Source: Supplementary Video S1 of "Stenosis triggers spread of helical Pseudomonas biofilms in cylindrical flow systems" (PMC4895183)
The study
The authors inject Pseudomonas putida into networks of narrow cylindrical tubing, pump minimal medium through slowly (laminar flow), and examine how biofilm develops near connectors, junctions and clamps. They combine experiments with flow and mechanical simulations.

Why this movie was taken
To follow biomass at one fixed position in the circuit, past a clamp that partly closes the tube. It is a time-lapse from a USB microscope, a single view of a translucent tube lying diagonally across the frame. The strains in the study are GFP-labelled derivatives of KT2440 or mt-2; which one is filmed is not stated. No fluorescence imaging is described for this movie, so green should not be read as GFP; the textured green area is outside the tube. Average fluid velocity is about 0.8 mm/s, slower near the walls. One second of movie is 1.75 h of experiment; total duration, flow direction in the frame and scale are not given (tubing in the study is 1 or 2 mm inner diameter).

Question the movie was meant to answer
Does biomass inside the tube change in shape or position over time under flow, and if so, how?

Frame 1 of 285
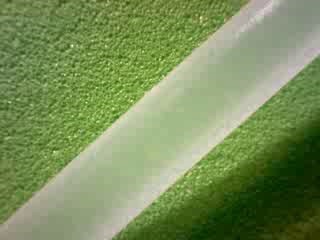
The system is a community of Pseudomonas putida living inside a narrow tube through which minimal medium creeps in laminar flow. Medium brings in carbon and oxygen and carries off waste. It also washes out swimming cells, since transit through the tubing is probably much faster than division, so the lineages that persist are those that hold on to a surface. In other work, P. putida does this with large surface adhesins such as LapA, held at the cell surface when cyclic-di-GMP is high, and then embeds itself in a matrix of proteins and polysaccharides. That matrix makes a biofilm viscoelastic: it can stretch, creep or break under drag. A clamp squeezes the lumen, so medium must speed up and bend through the constriction, changing both the supply of cells and nutrients and the pull on any attached material. The experiment asks whether biomass here stays put, grows, deforms or moves.

At this moment the bacteria have built no recognisable biofilm: the lumen is smooth and evenly translucent between its paler walls, without a clump, filament or opaque wall layer. Scattered cells or a thin film could already be attached, because this low-resolution view, which relies on biomass blocking or scattering light, would miss them.

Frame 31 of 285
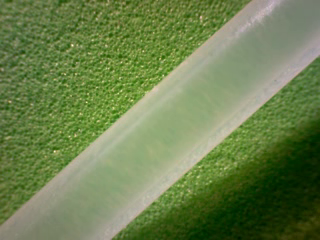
The bacteria still have no biofilm that this view can resolve, so the community is probably in its attachment and early-growth phase. At ordinary playback rates the interval covers only an hour or two. In minimal medium P. putida typically needs about that long to divide once or twice, so settled cells would remain sparse or form a layer too thin to scatter much light.

The lumen stays translucent, with no clump or filament growing or moving along it. A pale line beside one inner wall appears within a few frames, drops out for single frames, and then weakens towards the end of the interval. Cells could not build and lose so long a layer within minutes, so it is more likely the tube's inner edge catching the light than a wall film, though a thin film cannot be excluded. The smooth lumen I described at the start was partly coarse compression; the faint texture now visible therefore cannot be counted as new growth. Nothing yet shows how flow shapes the biomass.

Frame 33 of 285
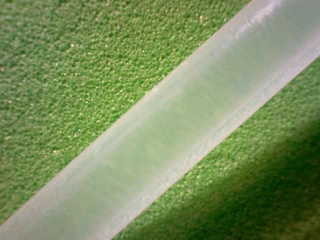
The bacteria did not visibly add, lose or reshape biomass over this interval. The lumen stays open, with no clump, filament or thickening wall layer, and its faint texture keeps its place. That fits the biology: at ordinary playback rates two frames span under a quarter of an hour, well short of a typical *P. putida* division in minimal medium, so growth alone could hardly change how much light the cells scatter. A passing or detaching clump could appear that fast, but none is seen.

The lumen does look paler, but the tube walls and the material outside brighten in the same step, so this reflects illumination or exposure, not cells accumulating. The pale line along the inner wall blurs at the same moment, which weakly supports reading it as the tube's edge rather than a growing film. Attached cells too sparse to resolve remain possible.

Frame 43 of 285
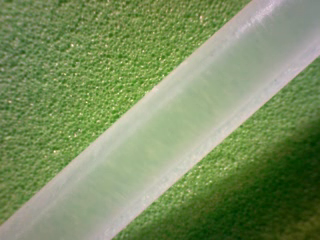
The bacteria again show no visible gain, loss or rearrangement of biomass. At ordinary playback rates these ten frames span a little over half an hour, probably less than one *P. putida* doubling in minimal medium, so even a healthy attached population could not yet double the material that scatters light. The lumen stays open and its faint mottling holds its place, with no clump lodging, filament stretching or sheet peeling under the flow.

The pale line along one inner wall recovers a little over several frames but stays fainter than it was earlier in the movie. A slow recovery alone would be compatible with a thickening film, yet the line was stronger before and faded within minutes, so the tube's inner edge under changing light still fits better. Sparse attached cells, which are probably the founders of any later biofilm, would still go undetected here.

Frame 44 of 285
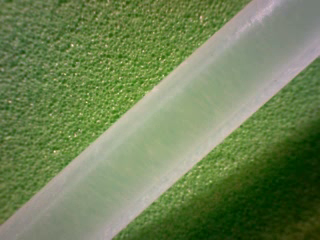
The bacteria show no visible gain, loss or movement of biomass across this single frame, which is about four minutes at ordinary playback rates and far too short for growth to register. The lumen remains open, and the slight dimming extends to the material outside the tube, so it reflects lighting rather than cells. Small differences in the lumen's faint texture are no larger than frame-to-frame image variation.

The flow sets what this view can reveal. At 0.8 mm/s, medium would travel nearly 20 cm between frames, so the liquid near the tube's axis is replaced many times over. Drifting cells or loose clumps would probably cross the view in seconds and fall between frames. My earlier remarks that no clump was passing are therefore weak evidence about detachment: this movie can mainly track biomass that holds on to the wall or is tethered to it, and none is yet resolvable.

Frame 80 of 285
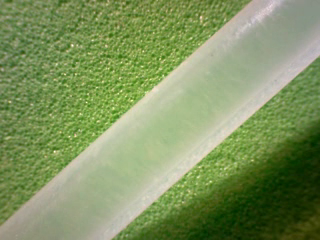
The bacteria have probably begun to form faint strands of biomass, and these are already moving along the tube. For most of these 36 frames, roughly two hours at ordinary playback rates, the lumen's mottling keeps its place. In the last half dozen or so frames a barely visible oblique strand appears near one end of the view and advances by perhaps a quarter of the bore, while marks in the tube wall stay fixed. A second faint patch farther along may have started moving the same way slightly earlier. Division alone would thicken cells where they sit; a shift along the tube suggests cells bound in matrix and slowly dragged by the medium, though contrast is close to the limit of this view. The lumen stays open.

The pale line beside one inner wall fades within a few frames early in the interval and stays lost. Altered lighting on the tube's inner edge is likely, since the shading outside also shifts; a thin film forming over the edge, or loss of one, is possible but would have to happen within minutes.

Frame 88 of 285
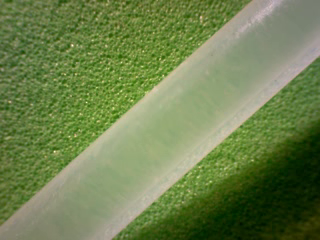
The faint strands of biomass keep moving along the tube in one direction. Over these eight frames, about half an hour at ordinary playback rates and probably less than one *P. putida* division, the oblique strand near one end advances by roughly a fifth of the bore, while pale specks at the wall and marks in the tubing hold their places. Depending on the tubing's bore, that is about 0.1 to 0.2 µm/s, thousands of times slower than the mean flow. A free clump would be gone within seconds, so the strand is probably held together by matrix and restrained by the wall or by attachment elsewhere.

The strand lies obliquely along the tube, with its extent drawn out more than its width, as a thread would be. Much of the other mottling stays put and is more likely texture in the tubing or the backing seen through it. The lumen's dimming is mostly a single early step shared with the material outside, so it does not show cells blocking more light.

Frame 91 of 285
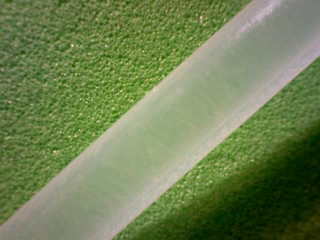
The faint strands of biomass probably edge a little farther along the tube, by about a twentieth of the bore in these three frames, roughly ten minutes at ordinary playback rates. So small a step is near the limit of this view, but it matches the pace and direction of the preceding half hour. Steady slow travel suggests that the matrix binding these cells yields or slips continually under drag, since growth could not move material that far in ten minutes.

The lumen stays open, with no raised wall layer. Its brightness rises and then falls along with the material outside the tube, so the flicker comes from lighting rather than from cells scattering more or less light. Some short marks near the middle soften while others look crisper without shifting; these do not belong to the moving strands and could be tubing texture or compression.

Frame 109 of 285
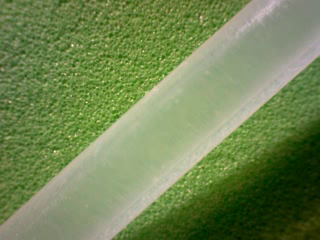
The bacteria's faint strands keep travelling the same way, by roughly a quarter of the bore over these 18 frames, about an hour at ordinary playback rates and perhaps one *P. putida* division. A second faint feature farther along moves in the same direction, so this is not one isolated wisp. Tubing marks stay fixed and the fixed mottling near the middle softens. The strand reaches obliquely across part of the lumen, which fits a soft thread of matrix-bound cells better than an even wall film, though its outline is barely resolved. A small pale patch beside one inner wall holds its place; its slightly altered contrast could be attached cells or a flaw in the tubing.

The drag available is small. For tubing this size, 0.8 mm/s gives a wall shear stress of only a few millipascals away from the clamp, probably too weak to strip firmly attached cells. Biomass that nevertheless creeps must be soft or weakly held.

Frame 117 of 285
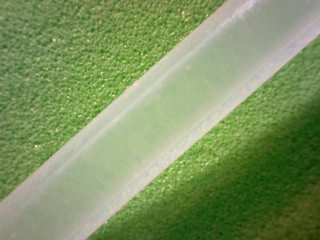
The faint biomass strand probably keeps creeping the same way, by about a sixth of the bore over these eight frames, half an hour at ordinary playback rates. In the last frame the tube, its faint marks and the material outside all shift together, so the camera's view moved; the creep is what remains after allowing for that jump. Growth could hardly carry a strand this far in less than one doubling, so slow yielding or slipping under drag remains the likelier cause.

The pale line beside one inner wall returns almost at once along much of the tube, as the shadow outside lightens. Attached cells could not divide and secrete enough matrix to build so long and even a layer that fast. The line's earlier appearances and losses favour the tube's inner edge catching the light, and its return weakens my frame 80 suggestion that a film had covered it. The lumen stays open.

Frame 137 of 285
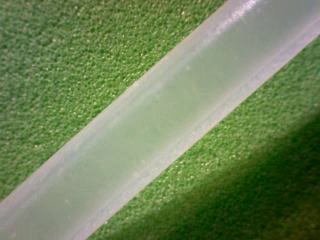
The bacteria's soft biomass creeps on in the same direction and becomes a little easier to see. Over these 20 frames, a little over an hour at ordinary playback rates and perhaps one *P. putida* division, a pale wisp advances by roughly a quarter of the bore past specks that do not move. It is probably the earlier strand, more strongly scattering as cells and matrix accumulate.

Several small pale specks hold their positions and stand out progressively more, although the texture outside the tube gets no sharper. That fits attached clusters gaining cells, though flaws catching changed light remain possible. Judged against the bore each is at most several tens of micrometres across, too large for one founder's descendants so far, so ready-made aggregates are likelier founders than single cells. The lumen also turns slightly paler relative to the tube's walls, which could be the start of a thin film.

The pale line along the inner wall fades over about ten frames, so it again behaves as a lit edge rather than built or stripped matrix.

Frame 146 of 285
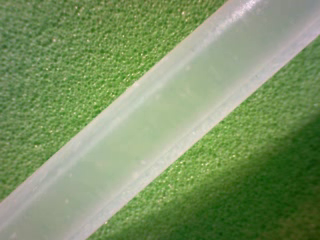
The bacteria's soft wisp keeps creeping the same way, by about an eighth of the bore over these nine frames, a little over half an hour at ordinary playback rates. Its slow steady pace is like that of the last hour, so the matrix neither stalls at a stretch limit nor lets go. A second, fainter wisp well ahead shifts little if at all, so different parts of the biomass are probably held with different firmness.

The small pale specks keep their positions and some brighten slightly. One doubling of a compact cluster's volume widens it by only about a quarter, and half an hour would probably add 10% or so, below what this view resolves; their firm hold contrasts with the creeping wisps. The lumen remains open.

The pale line along the inner wall returns at its former place, again favouring the tube's edge over newly built matrix.

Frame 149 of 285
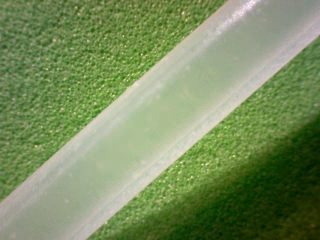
The bacteria's soft wisp shows no movement that can be resolved over these three frames, roughly ten minutes at ordinary playback rates; at its recent pace it would creep only a few hundredths of the bore. It keeps its form, and the small pale specks keep their positions, so neither detachment nor sudden release has happened. The lumen stays open.

The pale line along the inner wall softens again, leaving a patchier band. The shadow outside deepens first, while the line is still clear, so that shadow is not an exact guide to the line's visibility. In other work, starved *P. putida* biofilms disperse rapidly, when falling cyclic-di-GMP lets the protease LapG cut LapA from the cell surface (PMC5741744). But medium is supplied continuously here, and a dispersed film could not regrow as quickly as this line has previously returned in the same place. Changing light on the tube's inner edge remains likelier.

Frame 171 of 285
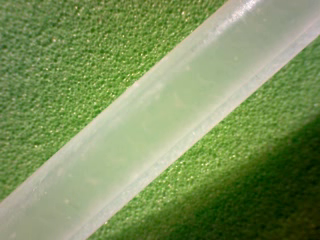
The bacteria's soft biomass is becoming distinct as several short, curved wisps, and it goes on creeping. Over these 22 frames, almost an hour and a half at ordinary playback rates and perhaps one *P. putida* doubling, the wisp near the middle advances by about a quarter of the bore, and another well ahead of it advances by a similar amount. Specks close by stay fixed, so camera movement cannot explain the shift. The pace, about 0.1 µm/s, is several thousand times slower than the mean flow and much like that of the preceding hours.

The middle wisp forks and other wisps strengthen as they move, so cells and matrix are probably accumulating in them. Slow travel beneath fast-moving medium suggests a matrix that yields, or bonds to the wall that break and re-form, since free clumps would leave within seconds. A stationary speck farther back also brightens markedly without shifting, as an attached cluster gaining cells might. The lumen remains open, without a thick wall layer.

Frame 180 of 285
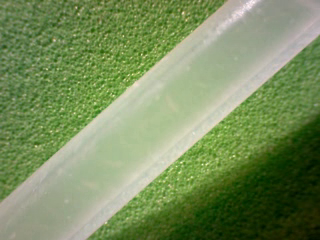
The bacteria's soft biomass keeps creeping along the tube in one direction. Over these nine frames, a little over half an hour at ordinary playback rates, the wisp near the middle loses its forked look, becomes a more continuous curved streak and advances fairly steadily by about a sixth of the bore. Fainter wisps ahead advance in the same direction by about a ninth of the bore, past specks that stay fixed.

Creep this slow, beneath medium moving at hundreds of micrometres per second, suggests matrix-bound cells that yield or drag along the wall. Growth alone could hardly relocate a wisp without enlarging it.

The streak lies mostly across the tube, unlike a free-ended streamer trailing downstream. The study describes the biomass in this movie as a thread, and its simulated threads buckle into a helix, so each curved streak is probably the visible side of one turn of a winding thread. The missing sides of the turns are not seen here, so a folded wall film is not excluded. The flow direction is unknown, and the lumen stays open.

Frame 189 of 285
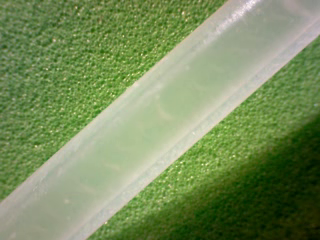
The bacteria's soft biomass creeps on in one consistent direction, at the fastest pace yet for the middle streak. It advances by perhaps a fifth of the bore, passing fixed specks nearby. Fainter wisps ahead of it shift the same way by less, and a broader pale band edges into view behind, probably another turn of the thread.

At ordinary playback rates the streak moves roughly 0.1 to 0.2 µm/s, thousands of times slower than the mean flow. That suits matrix-bound biomass yielding under drag, with adhesive bonds breaking and re-forming, better than free clumps or division. The streak also becomes more bowed, its middle ahead of its ends, as a turn held at the walls would if dragged or if it curved around the lumen.

One attached speck lets go. A bright speck well behind the streak, fixed for hours while it brightened, slips a short way in the direction of creep, stretches, and is gone within about a quarter of an hour. It was probably a cluster of cells detaching, and its slip supports the creep being downstream, though flow direction is not given. The lumen stays open.

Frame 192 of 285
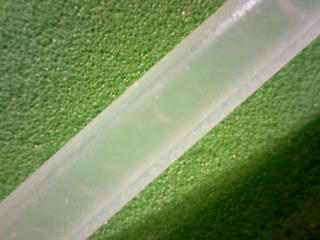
The soft biomass keeps creeping the same way along the tube. In about ten minutes at ordinary playback rates, the bowed middle streak advances by perhaps a twentieth of the bore, near the 0.1 to 0.2 µm/s estimated before, while specks beside it stay put. A purely elastic thread under steady drag would stretch and then stop. Continued motion over hours therefore suggests that the matrix flows viscously or slides as cells' bonds to the wall break and re-form, though this short interval cannot separate the two.

The broader pale band behind also advances, at least as far as the streak. This supports a series of turns or folds rather than one isolated wisp. If the band really is faster, material could be bunching up behind the streak, but the difference is too small to trust. Fainter wisps farther ahead barely move, by amounts near the limit of this view. The lumen remains open.

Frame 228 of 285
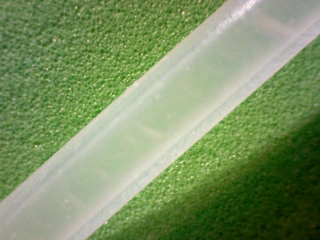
The soft biomass keeps creeping the same way, but it slows. Over 36 frames, a little over two hours at ordinary playback rates, the middle streak advances about two fifths of the bore, with more than two thirds of that in the first half. Its pace in the second half is under half that of the first. The matrix may be nearing the limit of its stretch, or cells may be strengthening their hold on the wall; a change in flow is also possible.

The broad band behind advances slightly farther, now reaching across much of the lumen, and the fainter wisps ahead move too, slowing over the same hours. This shared slowing past stationary specks favours connected biomass, as several turns of one thread would be, or a common change in drag. The streak becomes straighter and more slanted, so its earlier bow was not permanent.

A small pale spot now lies where the streak had been. No speck was distinct there before the streak arrived, so it is probably material left stuck to the wall. The lumen also turns gradually paler relative to the tube's walls, which fits cells and matrix accumulating in it, but it remains open.

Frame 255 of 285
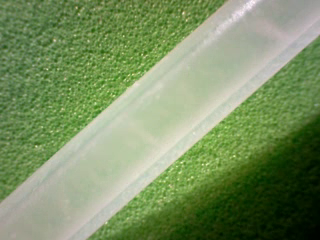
The soft biomass keeps creeping the same way, and slows further. Over 27 frames, a little under two hours at ordinary playback rates, the middle streak advances by only about a tenth of the bore while marks on the outer tube stay put. That is roughly a quarter of its pace two or three hours earlier. A matrix approaching the limit of its stretch, or cells gripping the wall more firmly, would do this; weaker flow would too. It has not stopped, so some viscous flow or renewal of adhesive bonds probably continues.

The broad band behind also edges forward by less than a tenth of the bore, and its stronger contrast could be accumulating material or changing light. The fainter wisps ahead probably move farther than the streak, so the biomass between them may be lengthening.

The streak and the wisps ahead become fainter. Thinning or detachment is possible, but the stationary specks fade too, including the spot left where the streak had been. The lumen meanwhile grows paler compared with the tube's walls, so a film building up over everything would also veil these details. The lumen stays open.

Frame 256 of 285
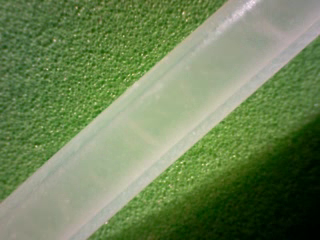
The soft biomass has not visibly moved, grown or broken up over this single frame, about four minutes at ordinary playback rates. At its recent pace, the middle streak would creep less than a hundredth of the bore in that time, too little to resolve here.

The streak nevertheless looks clearer, as a thin and nearly continuous line across much of the lumen. Cells could not divide and secrete enough matrix to rebuild it this quickly, so at least part of its fading in my last note was lost image detail, not thinning or detachment. The streak apparently stayed intact and held in place while it was hard to see.

The broad band behind becomes fainter without leaving its place, as the light on the tube and outside it dims. That weakens my suggestion that its stronger contrast meant accumulating material. The lumen stays open.

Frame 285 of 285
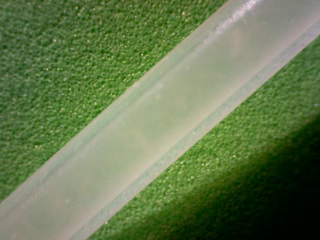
The soft biomass ends the movie moving unevenly, with one part swinging free. Over about two hours at ordinary playback rates, the broad band behind creeps slightly until roughly halfway. Then its end near one wall, which had been lagging, swings forward past the other end, so the band reverses its slant, no longer reaches that wall, and its centre advances by about half the bore within some 25 minutes before nearly settling. The swing passes through intermediate positions frame by frame, so it is one piece moving and not one patch fading as another appears. The likely cause is a lost anchor: the stretched thread lets go at that wall, is carried forward and is caught again by its other attachments.

The middle streak shows no matching lurch. It regains a hook and creeps about a tenth of the bore, close to its last pace, so the gap behind it narrows. The thread between them must have slackened or compressed, or the two are held separately. Specks nearby stay fixed.

The lumen is now clearly paler relative to the tube's walls than in the early hours, even as the light outside dims. That fits biomass building up as a haze or thin film, though clouding of the tubing cannot be excluded. Overall, soft biomass changes shape and creeps in one direction, probably downstream, without visibly closing the lumen.

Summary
*Pseudomonas putida* persists in moving medium by holding to surfaces. In other work, adhesins such as LapA anchor the cells (PMC5741744) and a viscoelastic matrix binds them, so biofilm under steady drag can stretch, flow or roll (PMC7798440). Times here assume 25 to 30 frames per second, making the movie about 17 to 20 h long.

For roughly the first 4 to 5 h (to about frame 70), the community built nothing this view could resolve. From about frames 73 to 80, barely visible oblique strands crept one way at roughly 0.1 to 0.2 µm/s, thousands of times slower than the medium. They strengthened into curved wisps by frame 171, while stationary specks brightened; one speck slipped forward and vanished near frame 184. The middle wisp was fastest around frames 180 to 189, then slowed to about a fifth or less of that pace. A broader band followed and, around frames 268 to 276, swung forward at one end and nearly settled. Biomass never visibly closed the lumen, but the lumen grew steadily paler than the tube's walls from about frame 100.

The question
Yes, probably: faint biomass changes both shape and position over most of the movie after the first few hours. The middle wisp bends, straightens and creeps past fixed specks in one direction. From frame 189 to the end it moves about two thirds of a bore, while the broad band advances a little over a full bore, half of it in the late swing. The authors describe the biomass as a thread, and their simulated threads buckle into helices, so the curved wisps are probably the visible sides of successive turns.

The movie answers only partly. The earliest strands are near the limit of detection, a helix cannot be seen whole, and flow direction is not given, so "downstream" and drag as the cause remain inferences. The vanished speck slipping the same way supports them. Accumulation is probable, because the lumen pales relative to both walls and backing, but clouding of the tubing could contribute. The clamp's effect cannot be isolated.

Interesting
First, biomass may arrive by creeping as well as by local growth. The broad band enters view already formed (about frame 183), so moving threads could colonise new wall without dispersing as single cells. The entry is fairly clear, its importance uncertain. Photobleaching stripes across GFP-labelled biomass would separate transport from growth.

Second, the wisps slow together after about frame 210, and then the band swings (frames 268 to 276). Tension building in a thread until an anchor fails would explain both. The swing itself is clear; the lost anchor is my reading, with moderate confidence. Faster fluorescence imaging with stepped flow, comparing wild type with *lapA* or *lapG* mutants, would test whether adhesion sets slip and creep rates.

Third, the moving material forms curved bands across the tube, as turns of a helical thread would; free-ended streamers would trail along it. My confidence is high for the orientation and moderate for the helix, since folds in a wall film could look similar. Confocal or optical coherence tomography could show whether the bands join around the lumen.

